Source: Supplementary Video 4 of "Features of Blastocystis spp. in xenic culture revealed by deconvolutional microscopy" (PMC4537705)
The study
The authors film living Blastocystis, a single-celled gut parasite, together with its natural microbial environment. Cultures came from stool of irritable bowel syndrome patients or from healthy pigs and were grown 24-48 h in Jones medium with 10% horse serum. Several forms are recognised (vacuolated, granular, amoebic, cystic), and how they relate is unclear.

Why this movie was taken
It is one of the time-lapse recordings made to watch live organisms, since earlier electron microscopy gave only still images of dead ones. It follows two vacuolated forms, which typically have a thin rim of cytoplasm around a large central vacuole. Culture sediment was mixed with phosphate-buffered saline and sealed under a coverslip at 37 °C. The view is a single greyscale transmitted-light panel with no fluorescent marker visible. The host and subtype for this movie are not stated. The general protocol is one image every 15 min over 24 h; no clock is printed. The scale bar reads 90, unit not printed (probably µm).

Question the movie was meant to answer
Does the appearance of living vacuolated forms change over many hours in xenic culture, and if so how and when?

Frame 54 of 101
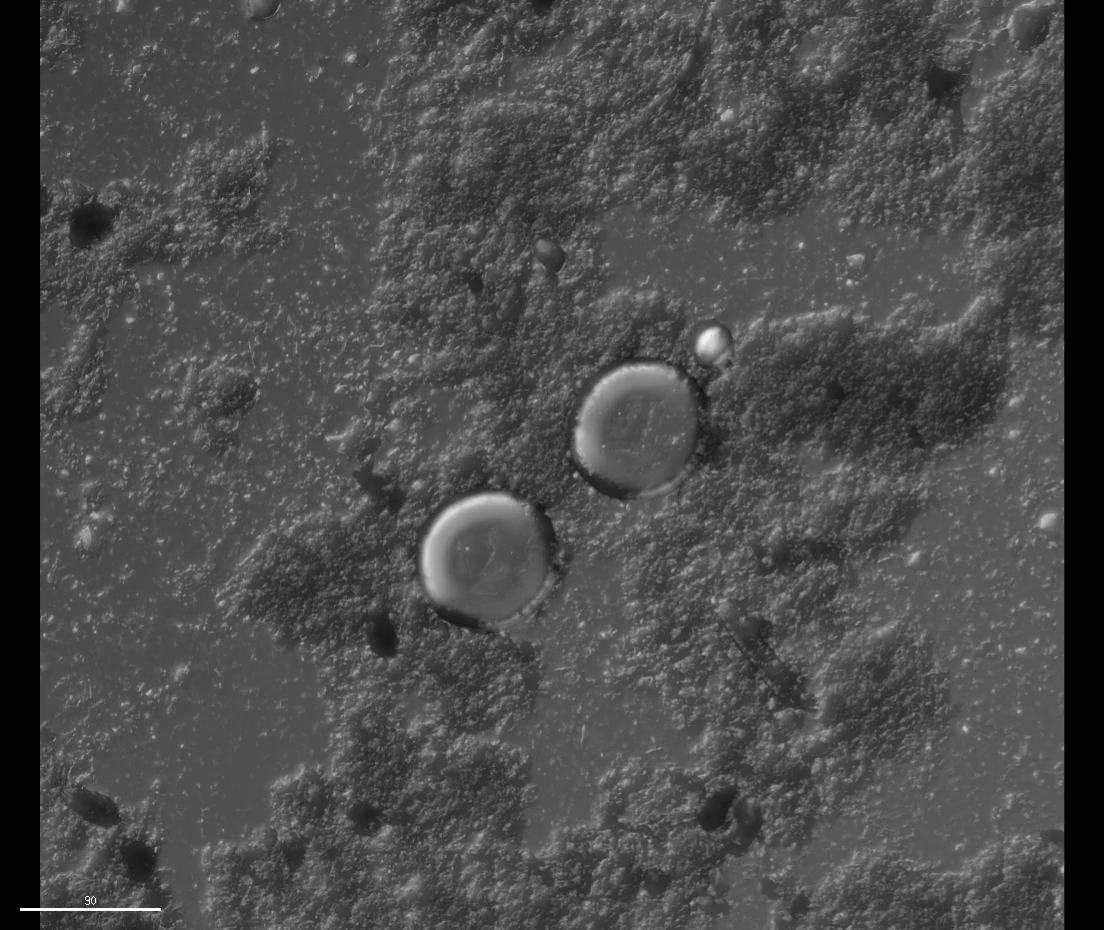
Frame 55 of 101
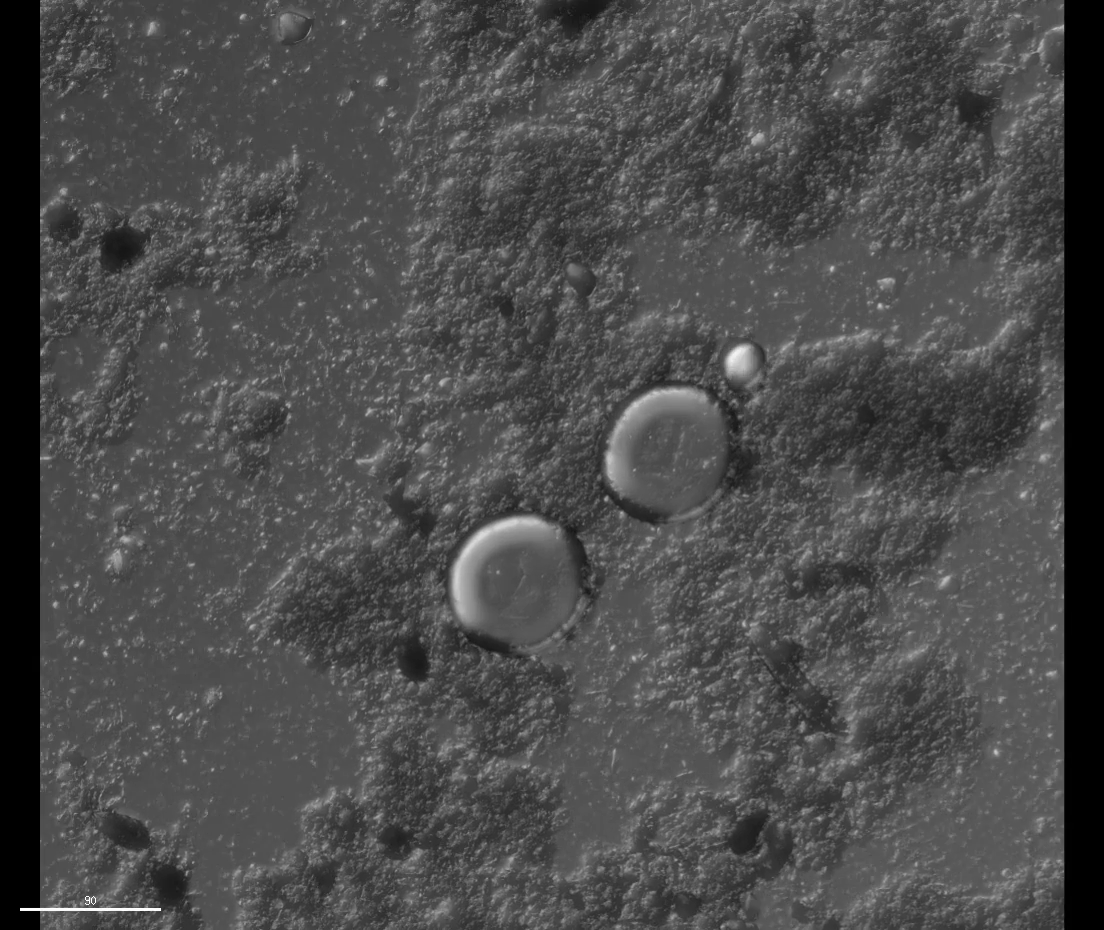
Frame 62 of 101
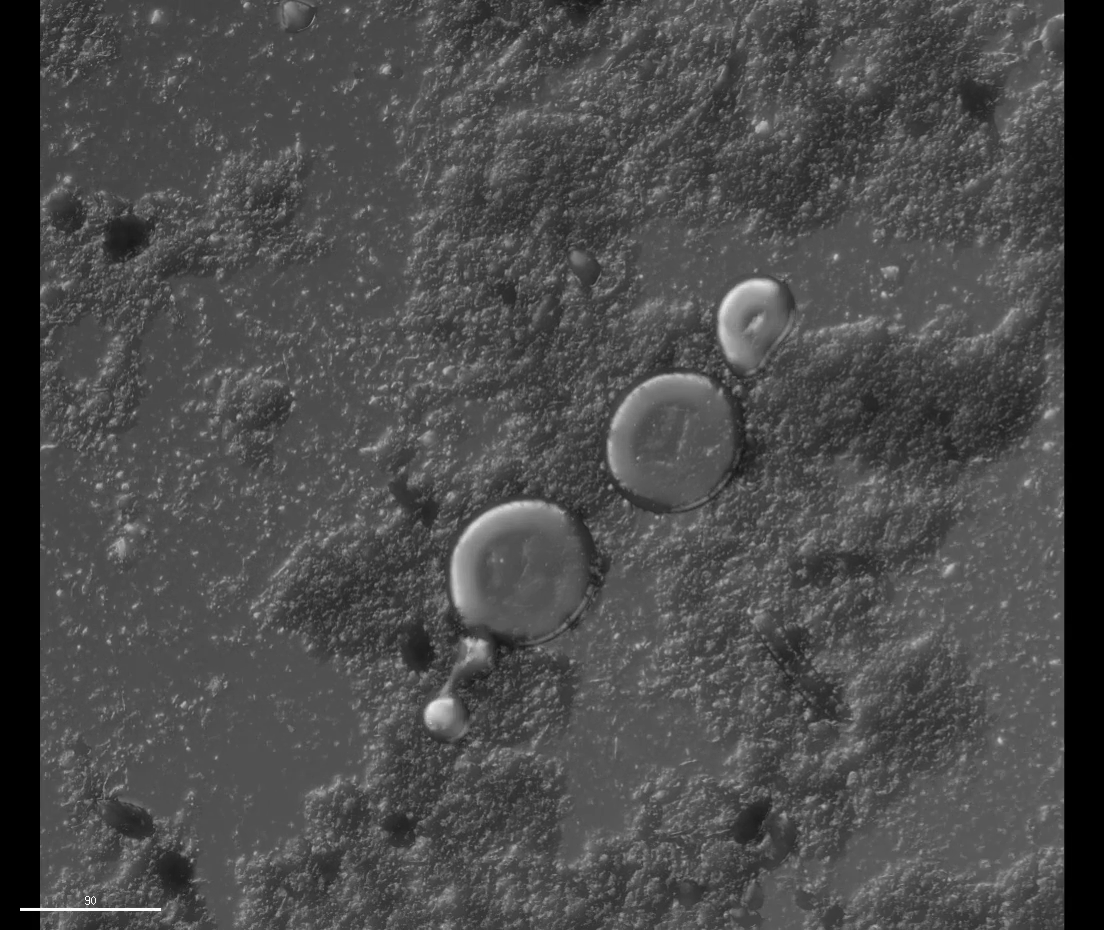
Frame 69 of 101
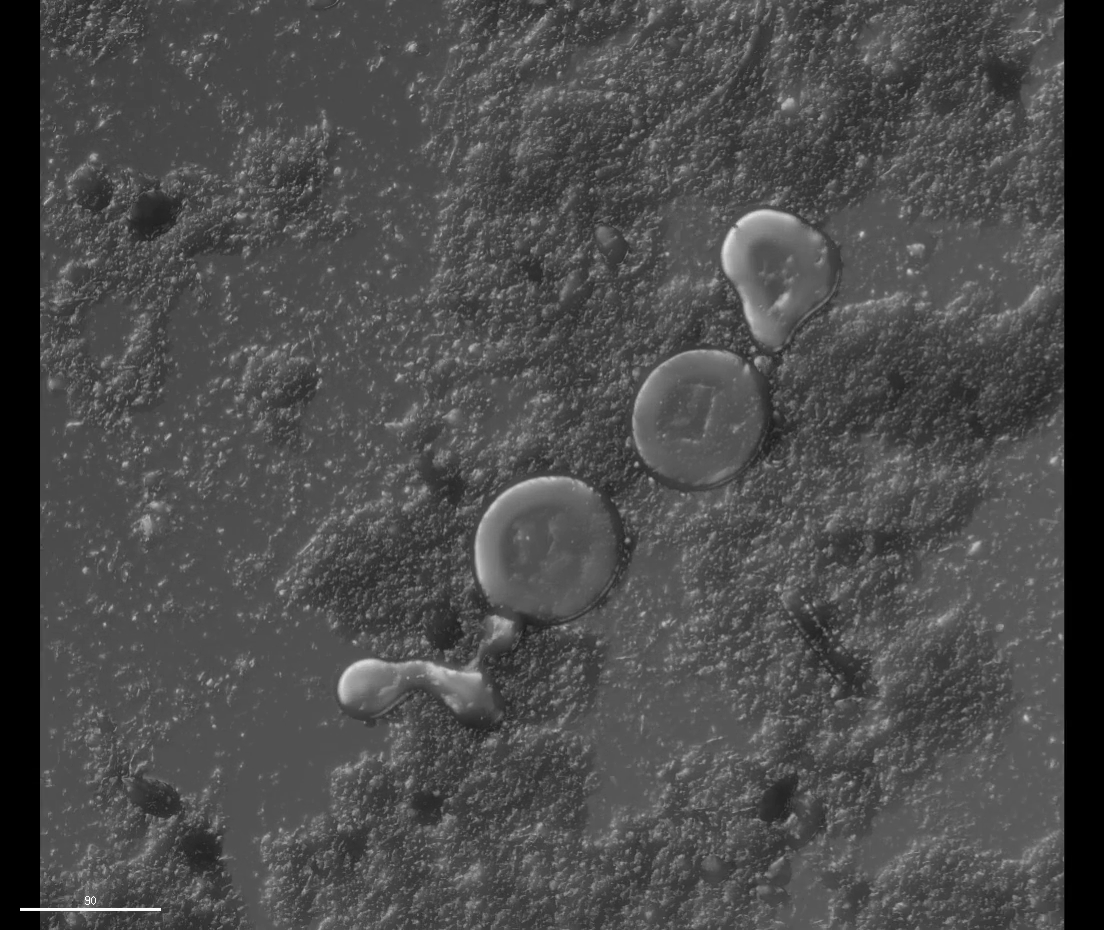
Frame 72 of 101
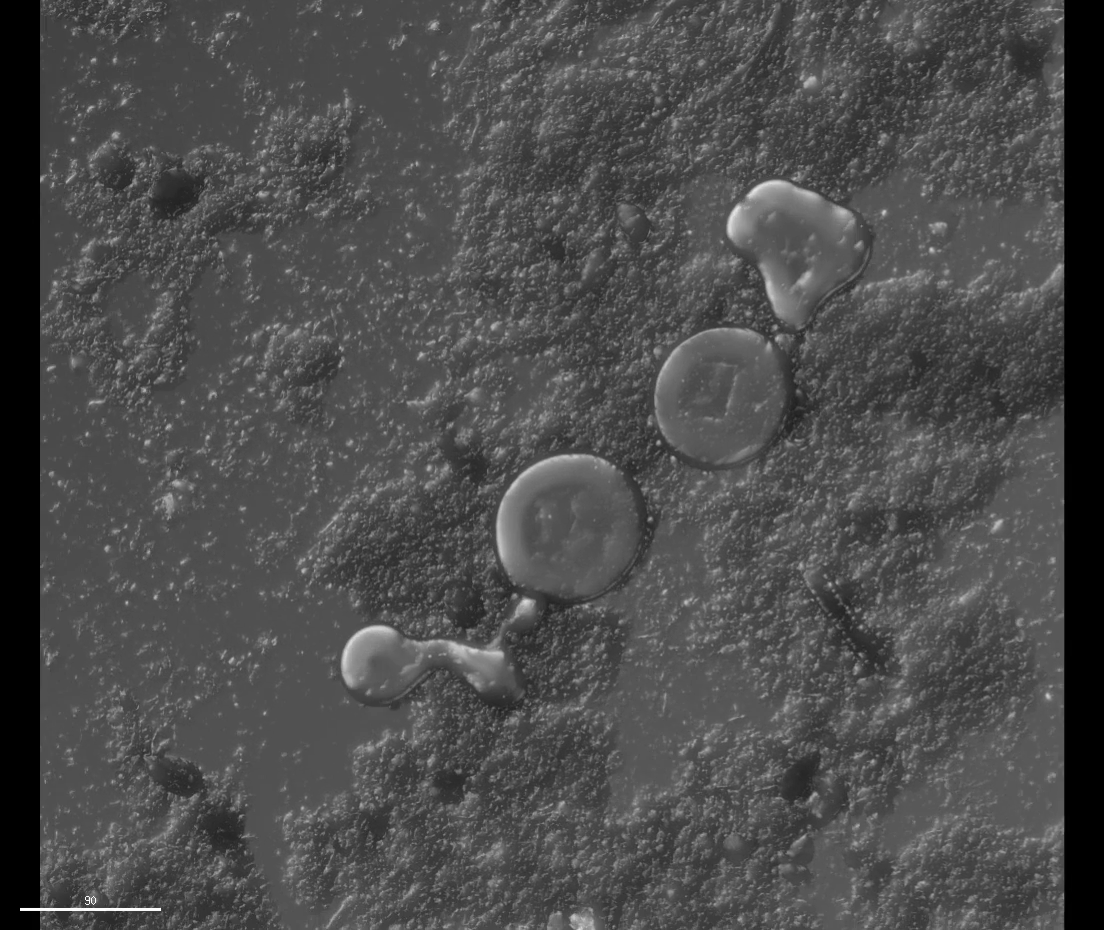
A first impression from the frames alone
Each body ends up covering about as much area as its parent or more, yet neither parent shrinks in outline. Seen: by frames 97-100 the upper body's projected area looks clearly larger than its parent's, and the lower bulb is at least as wide as its parent. The parents keep wide, round outlines while their edge relief becomes much weaker than that of the bodies. Inference: if the material came from the parents, they must have thinned or exchanged dense contents for water, or the bodies must be very thin or take up water. Shed material that stays optically denser than the cell it left suggests that selected dense contents leave while a stiff outer shell holds its diameter. Projected area is not volume.

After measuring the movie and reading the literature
Two extruded blobs outgrow parents that never shrink
In one movie, both of two gut-parasite cells push out a blob that ends up covering more area than the cell, which itself widens rather than shrinks, and one blob more than doubles in area after its visible strand to the parent breaks; what drives the late growth (flattening under the coverslip, water uptake or hidden supply) is untested.

Not tested, and not testable here: gap height, volume, dry mass, and what the material is. The claim below is about outlines of two cells in one movie.

In 2 of 2 vacuolated Blastocystis cells, an extruded body ends up covering more area than its parent: 1.81 times for the upper cell at frame 97 and 1.26 times for the lower at frame 100. The lower bulb without its arm only equals its parent. Neither parent shrinks; both widen by about 18% after opening. The paper says the cells deflate. Their outlines do not, although their rim relief falls to about a third before partly recovering, so thinning or loss of contents is possible.

The lower body's strand to its parent is visible at frame 76 and not at frame 77. Contrast measured along the path is noisy afterwards, because bacteria lie there. From then to frame 100 the body grows 2.3-fold. Late area gain therefore need not come from the parent, unless a connection lies out of focus. This was seen in one body only; no comparable strand was seen for the upper one.

My leading explanation, at 0.4, is escape of contents at one point plus flattening of the preparation as it dries, which the paper itself suspects. Widening parents, fading debris clumps and a steady ratio between the two cells' total areas (1.05-1.07, frames 70-97) agree. Several results do not. After frame 76 the lower parent widens only 9% while its body more than doubles, and the body's arm keeps its outline within 1-2 pixels, so simple uniform flattening fails unless the parent leaks and the arm is pinned or drains. The rim does not narrow, debris shows no sideways strain, and two of four debris regions do not clearly fade.

Swelling of a released gel (0.25) fits the growth after strand loss better but explains neither wider parents nor the unchanged arm. Hidden or arm-fed supply gets 0.15: the arm loses relief but is small. The first reader's selective loss of dense contents behind a stiff shell gets 0.12, since the shell's outline is not held and relief could not be made into a mass balance.

The event is already in the paper's text and Fig 9. What remains new is the area comparison, the widening parents and one case of growth after strand loss. The three other movies have no comparable extrusion. Confocal volumes in a chamber of fixed height would separate flattening from swelling.

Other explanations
(a) Extruded material takes up water and swells like a gel. About 0.25. For: growth after strand loss, parent widens far less than body, rim not narrowing. Against: does not predict wider parents or fading debris; the arm of the same material does not swell in outline.
(b) First reader's version: selected dense contents leave and a stiff shell holds its diameter. About 0.12 in that form. For: lower parent's relief falls from its own opening; body rims stronger than parent rims at f70-83. Against: outline expands rather than being held, 2 of 2; upper body's rim no stronger than its parent's at f91-97; relief is not a mass measure here (parents' values recover late with no source).
(c) Continued supply: arm draining into bulb, or an out-of-focus connection to the parent. About 0.15. For: arm loses relief (94 to 78 from f76 to f100) with fixed outline, and the stump fades too. Against: arm is small beside a gain of about 15,000 px2; no strand seen after f76.
(d) Living amoebic form that grows or crawls. About 0.04. Against: authors' look-alike on another slide has no discrete nucleus (Fig 10).
(e) Focus or contrast drift. About 0.04. Whole-image contrast falls, but there is no dilation (at most 0.11%) and gains far exceed edge error.

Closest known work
PMC4537705 (opened, source) is the nearest: same event, same cells. Same: enlargement, one-point extrusion, cell conserved. Left as new: body/parent areas, parents widening during extrusion against the word 'deflate', and growth of 1 body after its strand is no longer visible.
PMC4664278 (opened passages only): imaging flow cytometry; irregular ST1 cells are non-viable and amoeboid forms are rare among viable cells. Compatible with dying cells; no time-lapse or extrusion in passages read.
PMC6115916 (opened passages only): surface coats; repeats that many irregular cells are dying; no extrusion in passages read.
PMC4966910, PMC4222385, PMC6737371: search abstracts only. Searches in checks returned no other live record.

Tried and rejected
DIC rim integral as a mass balance: bright and dark edges disagree and parents' values rise late without a source. Debris strain: none, but debris stuck to glass would not move. Rim-shoulder width as height gauge: no narrowing, detection noisy; counted against. Step in debris contrast at opening: the drop at f54 follows a registration jump, not claimed. Strand contrast as proof of permanent loss: noisy after f77, so the claim rests on images. Movie 2 enlargement of about 17%: amoebic form, no extruded body, not used as support. Swelling at f1-45: contours unreliable.

